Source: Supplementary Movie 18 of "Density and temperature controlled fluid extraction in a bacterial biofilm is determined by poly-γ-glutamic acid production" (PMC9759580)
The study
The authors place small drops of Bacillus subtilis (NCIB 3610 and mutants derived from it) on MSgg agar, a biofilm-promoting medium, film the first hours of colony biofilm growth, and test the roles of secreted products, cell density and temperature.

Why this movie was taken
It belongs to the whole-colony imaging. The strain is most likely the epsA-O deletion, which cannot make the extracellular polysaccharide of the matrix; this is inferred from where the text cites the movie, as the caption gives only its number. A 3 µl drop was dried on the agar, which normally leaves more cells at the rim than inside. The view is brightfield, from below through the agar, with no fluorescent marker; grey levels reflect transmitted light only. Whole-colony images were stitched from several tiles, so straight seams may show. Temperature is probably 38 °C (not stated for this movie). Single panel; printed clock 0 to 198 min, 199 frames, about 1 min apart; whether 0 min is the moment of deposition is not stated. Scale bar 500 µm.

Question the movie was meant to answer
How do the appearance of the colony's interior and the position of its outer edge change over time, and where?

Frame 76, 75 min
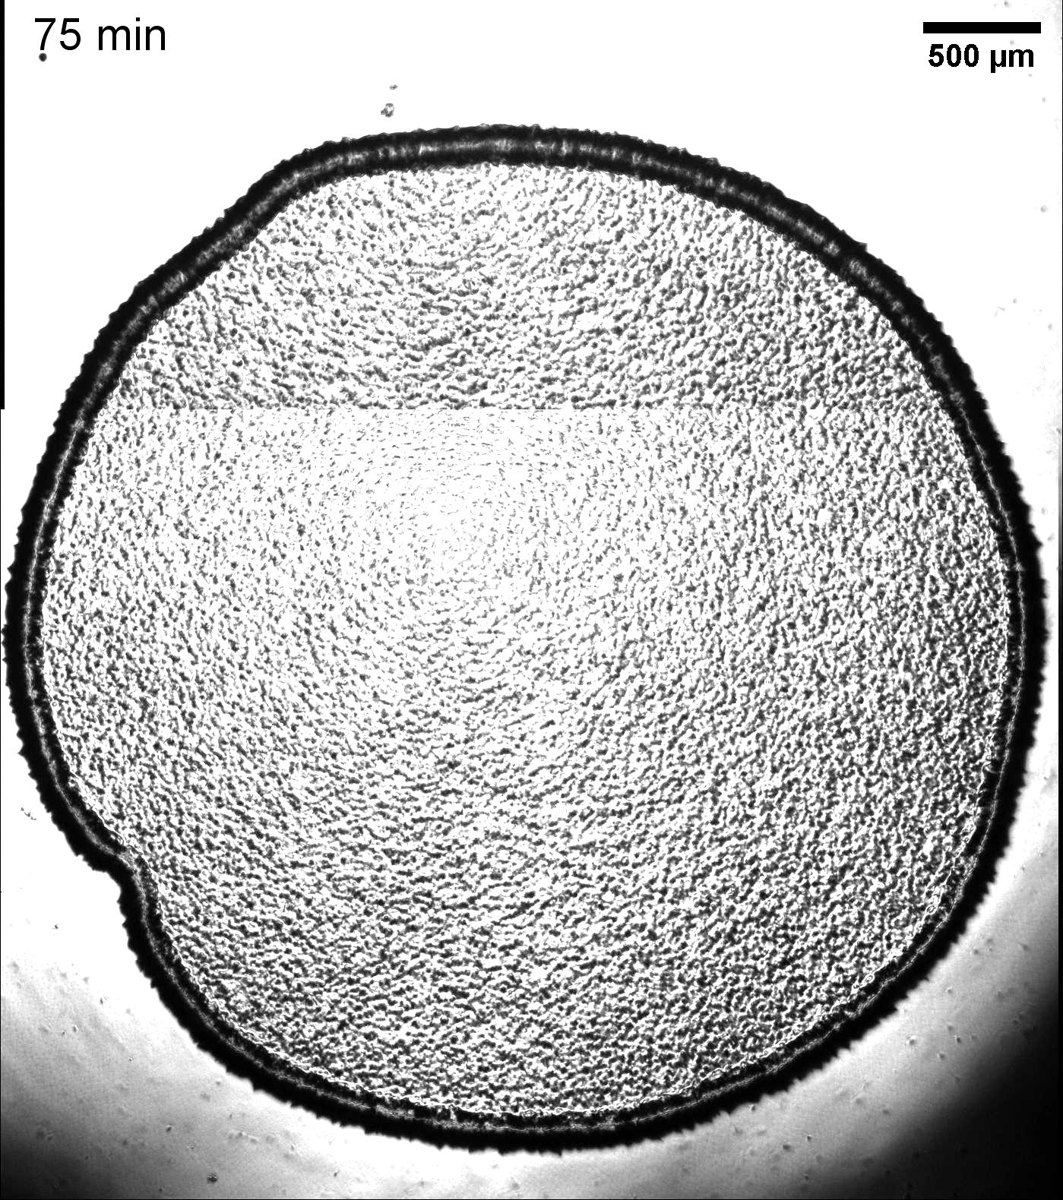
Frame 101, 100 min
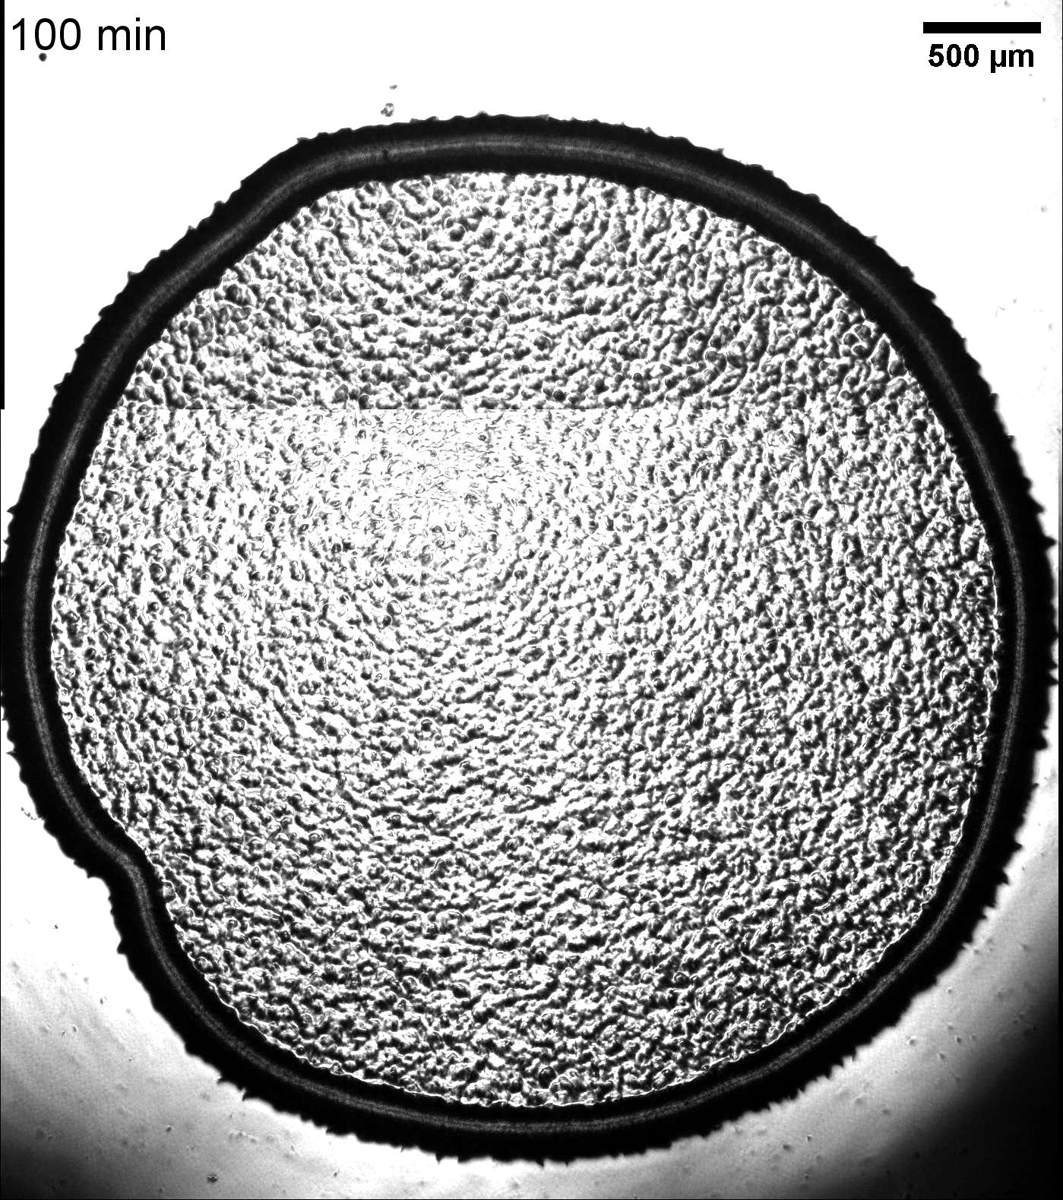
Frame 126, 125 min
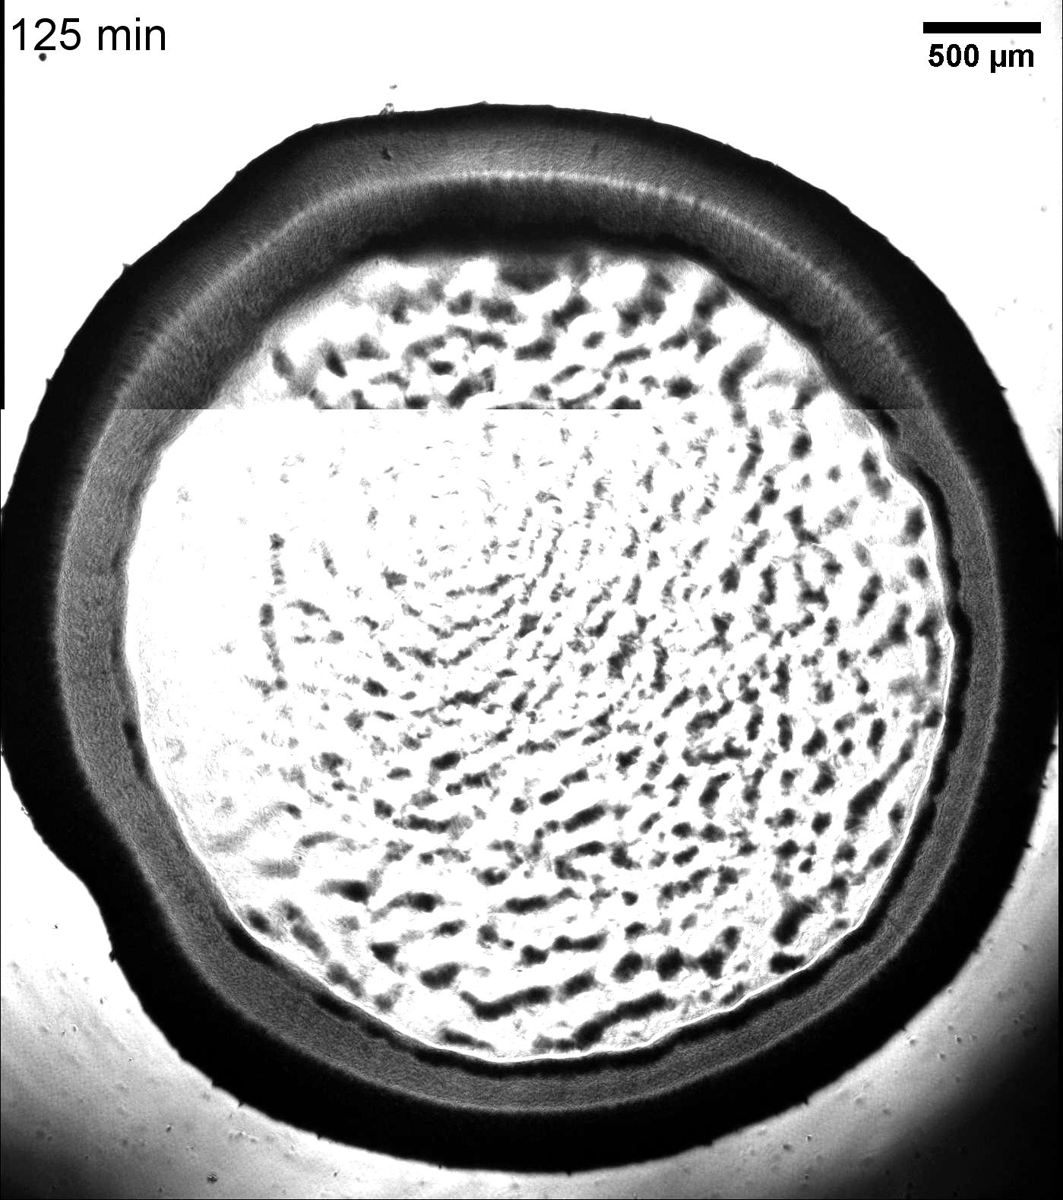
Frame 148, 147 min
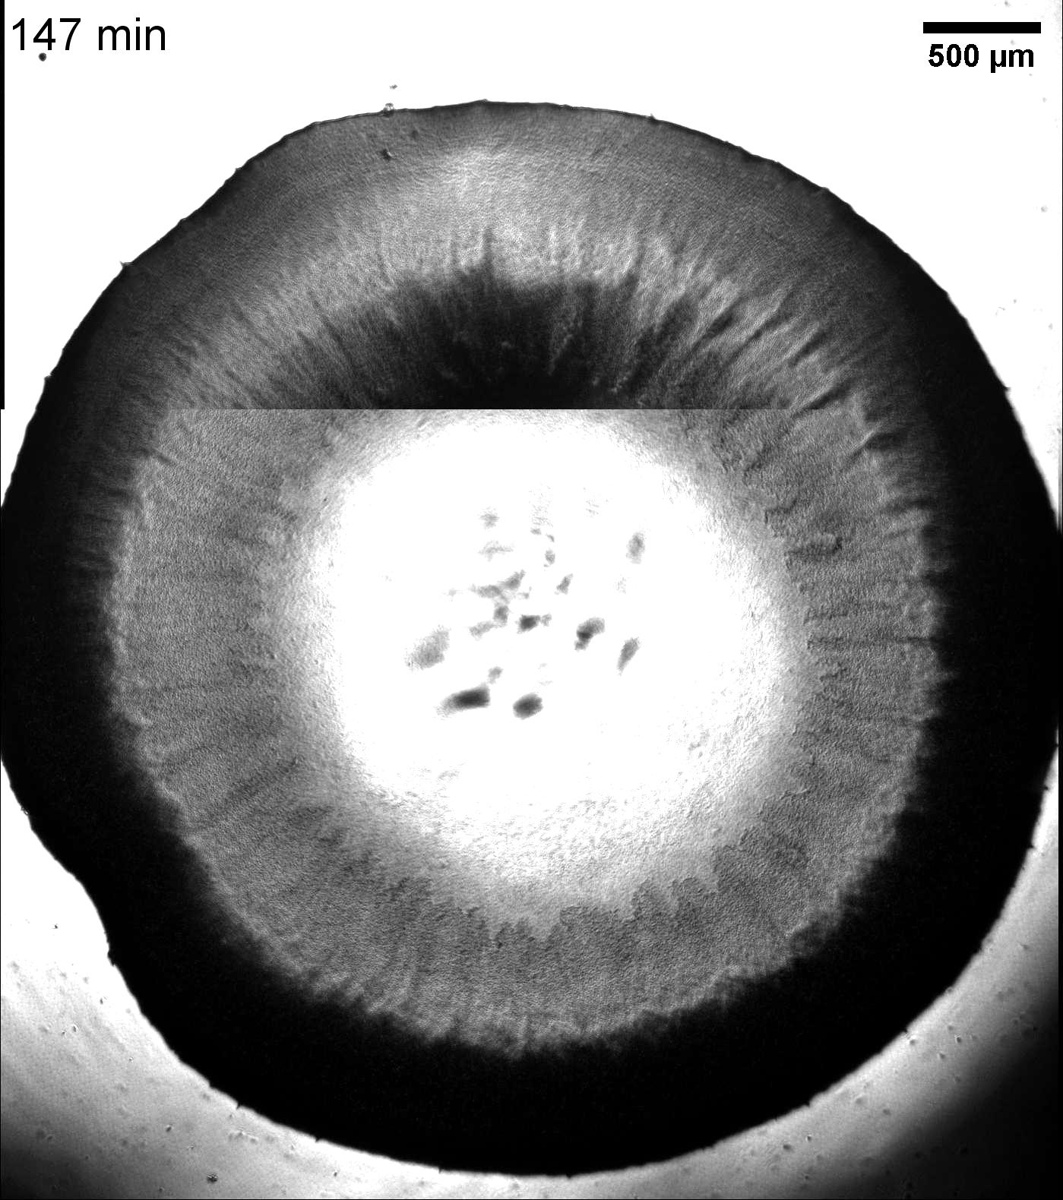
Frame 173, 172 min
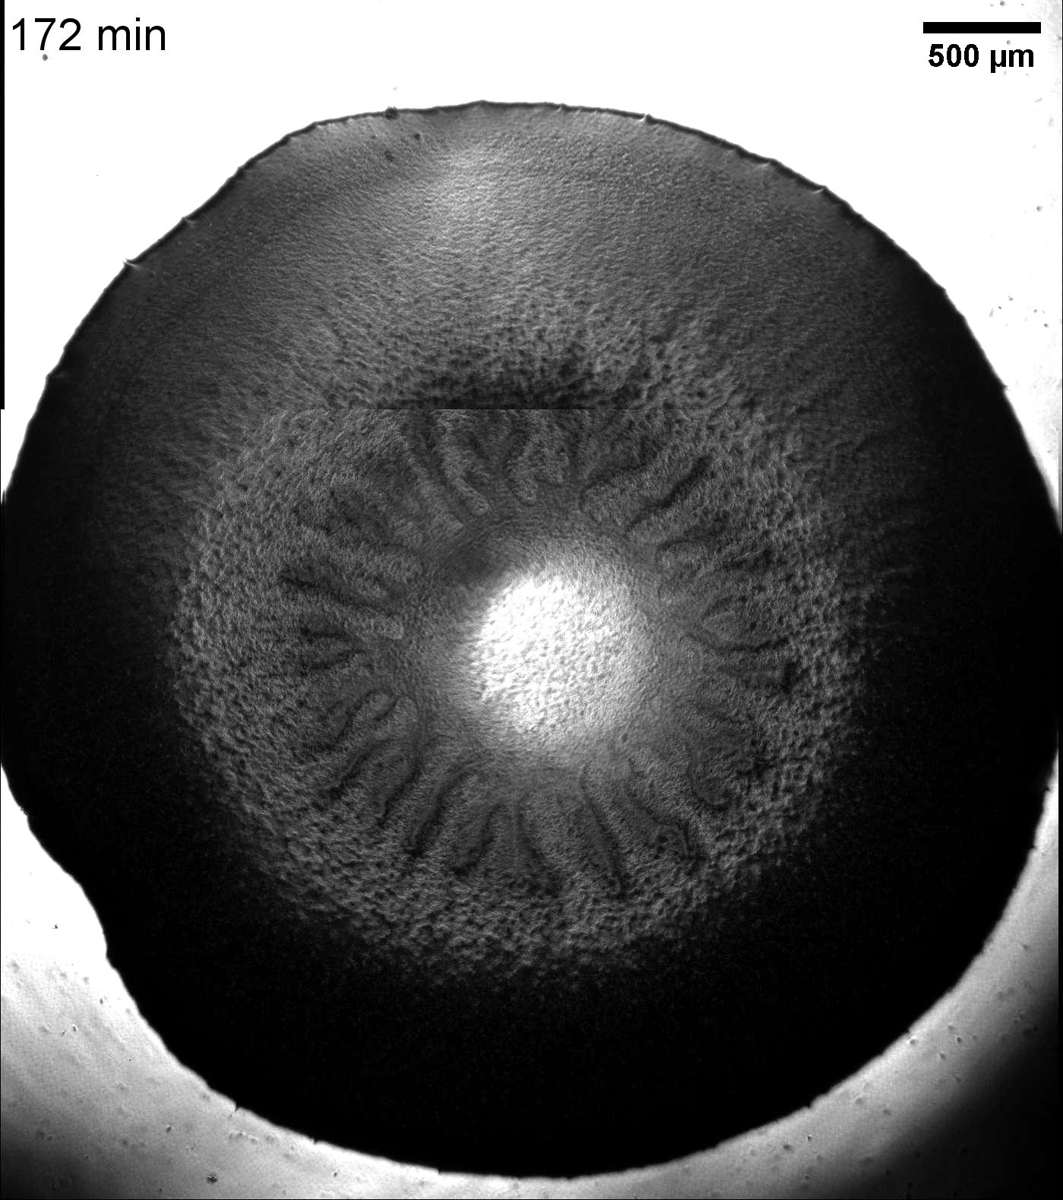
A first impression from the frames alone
A pale crest-like line migrates inward behind the wet front, and the radial ticks start on it. Seen: the pale line within the rim shifts inward between about 107 and 141 min. My contact-sheet estimate is roughly 0.3-0.4 mm, or about 10 µm/min, slower than the inner front. It breaks into regularly spaced ticks at about 120-130 min, while the inner front is still fairly smooth. Inference: if the line marks the near-flat crest of a fluid ridge, the instability begins on the ridge and not at the advancing front. That would point to a capillary, surface-tension-gradient or cell-density instability of a ridge, and not to simple fingering of an invading front. The notes record the ticks but not this migration or its separate speed.

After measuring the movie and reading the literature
Crest of a widening fluid rim moves inward
In two of two colony movies measured, a pale line that probably marks the top of the wet rim moves inward more slowly than the wet front as the rim widens; radial streaks then appear on the rim, but whether they start at its top, on its slope or at its front is not settled.

Two tests that the reader's interpretation needs could not be made: height profiles, and surfactin or flagellin mutants. The claim that ticks start on the line failed to repeat in the one other movie tested. What follows is narrower.

When this colony, probably the polysaccharide-minus mutant, draws water from the agar, its dense edge becomes a dark wet rim that spreads towards the centre. A pale line inside this rim moves inward. Kymographs in 8 of 8 sectors show it. Along the upper arc, within one tile, it travels about 0.32 mm between 107 and 141 min, averaging 9.5 µm/min while the inner front averages 26. The line was seen in 5 of 5 other movies opened, four of them independent, and its migration was measured in Movie 12.

The line is probably the ridge top. Each tile has its own lighting centre, located from interior texture, and the brighter side of the line reverses along the top arc about where that centre predicts. A band of cells would not reverse. The fit is good early (93-95% of upper-tile angles at 114-118 min) and poorer later (78% at 130 min). The brightest point is offset by up to 90 µm across the seam, so it is a lighting-dependent slope contour, not a material marker. This test was made in one movie.

Its separate speed is probably ordinary. With the outer foot nearly stalled, a widening ridge shifts its top inward more slowly than its front. The line stays at 0.40-0.58 of the rim width here and falls from 0.62 to 0.46 in Movie 12, so the geometry is approximate.

Where the streaks begin is unsettled. In the upper arc they first pass a shift-based null near the line at 118-124 min, intermittently, and farther inward at 130 min or later; the bins nearest the front do not pass when first testable. In Movie 12 the inner slope passes as early as the crest flank, and bins nearest the front pass at 216 and 224 min, although by eye the dark teeth arise on the inner slope. Crest-first and streak-free-edge are thus each 1 of 2. Regular spacing cannot be claimed before about 130 min.

The paper reports the front and its fingers and plots three moving features, but not this line. A capillary ridge at a swarm edge is already modelled. What is left as new is the inward-moving ridge top; the cause of the fingers remains untested.

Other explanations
Where the streaks start (shares of one question):
A) At the crest, then inward (the reader's version). For: order in the upper arc, 118-124 min at the line and 130 min or later farther in; flanks as dark as the inner zone (mean grey 44-50) were already significant at 118-120. Against: in Movie 12 the inner-slope bin (-255 to -154 µm) passes at 216 min, with the crest flank and before the line bin (220); visible dark teeth there arise on the inner slope at about 218-222 min; lower-tile sectors show no order. So 1 of 2 movies. Likelihood 0.2.
B) Across the ridge body almost together, the crest being where they are easiest to see. For: Movie 12. Against: the order in the upper arc. Likelihood 0.5.
C) At or very near the inner front. Against: in the upper arc the bins nearest the front do not pass when first testable and near-front contrast is about zero. For, and against my reading: in Movie 12 the bins nearest the front do pass when first testable at 216 and 224 min (not at 208), and near-front contrast is reduced but not zero (0.040 against 0.061 at the crest at 220 min). Front roughness was not measured. Likelihood 0.3.

What the line is:
D) A band of cells or matrix from the coffee ring. Against: it migrates 0.3 mm and reverses contrast. A contribution is not excluded. Likelihood 0.15.
E) Stitching or display artefact. Against: seen in non-stitched movies and both tiles. Likelihood below 0.03.

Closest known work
Nearest opened: PMC6491038 (Srinivasan et al. 2019, keyword passages read) treats a swarm front as analogous to a capillary ridge in a thin film and leaves interface stability, in the context of colony fingering, to future work, citing Trinschek et al. 2018 (not opened). Same: a fluid ridge at a colony edge. Left as new: the ridge top moving inward in a rim that widens inward.
PMC9759580 (source, opened): same movie, front and fingers; does not track the line.
PMC5827038 (search abstract only): a surfactant-loaded drop forms a rim that breaks up; no bacteria.
PMC4613199, PMC4616241, PMC10540860 (search abstracts only): B. subtilis swarm film flow, surface tension in swarming, P. aeruginosa dendrite models; none describes this crest in the abstract.

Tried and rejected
A streak-contrast map was contaminated by interior mounds, fine texture and darkness near the front; a shift-null test replaced it. The first polarity map was spoiled by tracking jumps at 0-105 deg and redone. Left-sector and early bottom-sector front tracks were rejected. Tick spacing before 130 min was rejected because it equals the pre-onset value. Frame-difference jumps near frames 47 and 148 did not break the line. An earlier draft said the leading edge was streak-free in both recordings; a check supports that in one only, so it was withdrawn. Not run: front-contour roughness, streak test in Movie 19, height profiles, surfactin and flagellin mutants.

